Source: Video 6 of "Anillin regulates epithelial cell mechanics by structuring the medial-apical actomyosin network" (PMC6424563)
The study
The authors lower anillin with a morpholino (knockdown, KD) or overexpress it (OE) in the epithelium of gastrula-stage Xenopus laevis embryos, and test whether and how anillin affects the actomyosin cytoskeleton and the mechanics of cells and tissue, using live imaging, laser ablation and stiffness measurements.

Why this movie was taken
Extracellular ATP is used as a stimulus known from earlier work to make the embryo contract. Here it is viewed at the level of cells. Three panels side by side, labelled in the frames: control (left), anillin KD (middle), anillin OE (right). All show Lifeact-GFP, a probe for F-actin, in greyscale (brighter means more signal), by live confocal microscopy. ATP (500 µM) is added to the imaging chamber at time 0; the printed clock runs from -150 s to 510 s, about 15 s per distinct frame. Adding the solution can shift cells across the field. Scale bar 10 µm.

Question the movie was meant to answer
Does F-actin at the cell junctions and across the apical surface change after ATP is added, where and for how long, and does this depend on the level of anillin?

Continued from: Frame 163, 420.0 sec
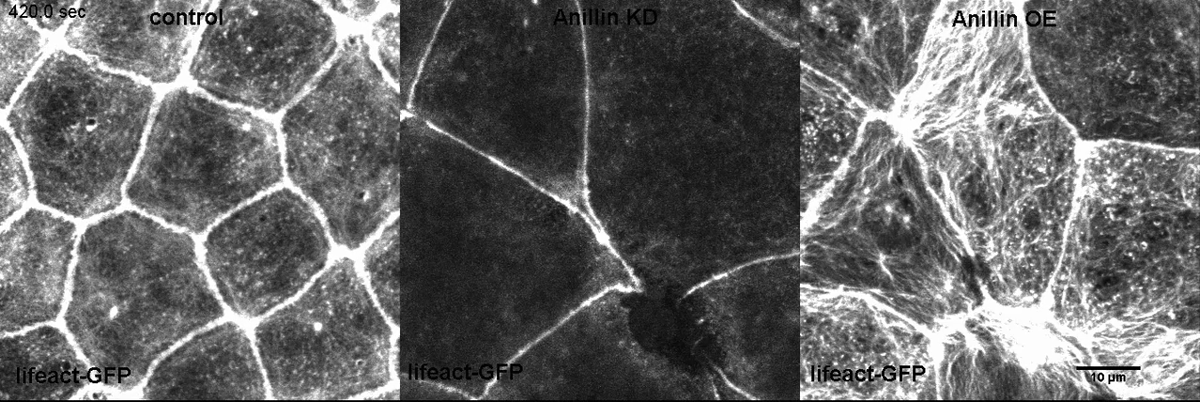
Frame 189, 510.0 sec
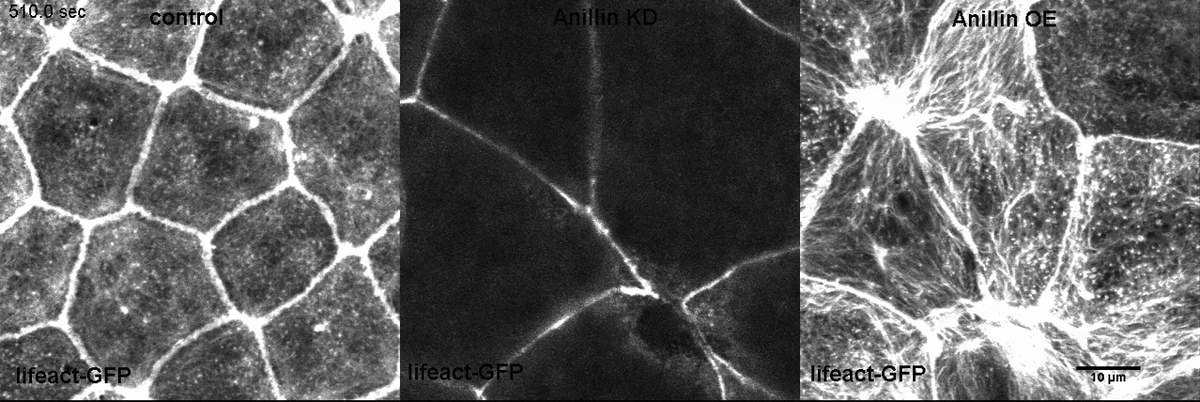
The overexpressing cells are still concentrating F-actin at vertices minutes after ATP, while control cells remain settled. From about 465 s, the upper vertex builds a dense, star-shaped hub that spreads into the adjoining cells, with apical filaments converging on it, joining the older hub at the lower vertex. Anillin-rich actomyosin is probably loading this corner and recruiting or gathering more actin, and the dark gap near the lower vertex narrows. Overexpressing cells in the same study also draw bundles to vertices without ATP, so this late hub need not be a response to it. The shared junction of the right-hand cell, which I described as clean, is again flanked by puncta and filaments, so remodelling there has not finished.

In the knockdown, cortex reappears around the dark area, which shrinks to about the size of the faint round body it held, between vertices that now lie closer together. Meanwhile other junctions blur and the medial cortex dims. A slightly deeper imaging plane would explain both, with the puckered surface coming into focus as the rest leaves it. This supports a pucker over a hole, but makes the recovery harder to measure.

Control cells keep continuous belts and faint medial puncta: their F-actin pulse has ended, but the rounded cell is still about a fifth smaller, and its upper neighbour about a tenth smaller, than just after ATP arrived.

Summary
The gastrula epithelium carries actomyosin force in a junctional F-actin belt and a medial-apical network. In Xenopus ectoderm, ATP acts through the receptor P2Y2 to trigger F-actin assembly and myosin contractility (PMC12516192); anillin level appears to shape where that happens. At rest, control cells had thick belts over a fine mesh, knockdown cells thin belts over sparse cortex, and some overexpressing cells long apical bundles. After ATP, overexpressing cells surged first (30-45 s), filling their apices with granular F-actin, each cell peaking and clearing at its own time. Control medial F-actin peaked at about 75 s; puncta cleared by about 135-180 s, but a diffuse medial signal stayed high to about 210 s and reached its earlier level only by about 420 s. Contraction followed the actin: two fully visible control cells lost about 15-20% of their apical area between 75 and 255 s and regained little by 510 s. Knockdown cells showed no broad medial surge. Instead, F-actin gathered at vertices from about 45 s and beside junctions from about 105 s, with local pulses to about 315 s, near dark areas that opened and shrank. Overexpressing cells turned patches into puncta and filaments and built vertex hubs, one from about 105 s and another from 465 s.

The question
Partly answered. Medial-apical F-actin clearly rises after ATP in control cells (compare 15, 60 and 105 s), first as puncta, then as a smoother haze that fades over several minutes, while the apices contract. With extra anillin the surge comes about one 15 s frame earlier, which uneven ATP arrival could also explain, and the array stays remodelled to the end (45, 255, 510 s). With little anillin the visible rise is confined to vertices and junctions (45-180 s), while the medial cortex stays near its resting level. Junctional change is less certain: control belts lose contrast during the surge and regain it, with little if any lasting thickening, though their signal is saturated; overexpressing cells gather actin mainly at vertices; knockdown junctions vary locally. Drift, tilt, focus and uneven Lifeact expression limit comparison, the knockdown's original cells leave view, and only one field per condition is shown.

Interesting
1. Knockdown actin clouds form beside junctions near dark areas that open, close and reopen. Without anillin, contraction may become local and unbalanced, puckering the surface. Low to moderate confidence: focus drifts, the largest dark area drifted into view already dark and holds a faint round body, and an overexpressing vertex had a dark gap before ATP. Test with z-stacks, a membrane marker, an active-RhoA probe and a barrier assay.

2. Control cells build medial F-actin within about 75 s but shrink mostly after it has peaked, and stay small after it fades. Myosin may need time to tighten the new network, and the contracted shape may relax slowly. The order is clear; the mechanism is a guess. Test with myosin and calcium reporters and with area tracking over longer times.

3. Overexpressing vertices build star-shaped hubs with filaments converging on them (lower vertex from about 105 s, upper from about 465 s). Anillin may anchor medial bundles at vertices and keep loading them. The hubs are clear; tension is inferred. Bundles also converge on vertices in overexpressing cells filmed without ATP, so the late hub may be independent of it. Test with a no-ATP control, myosin and vinculin imaging, and laser cuts of bundles or the vertex.

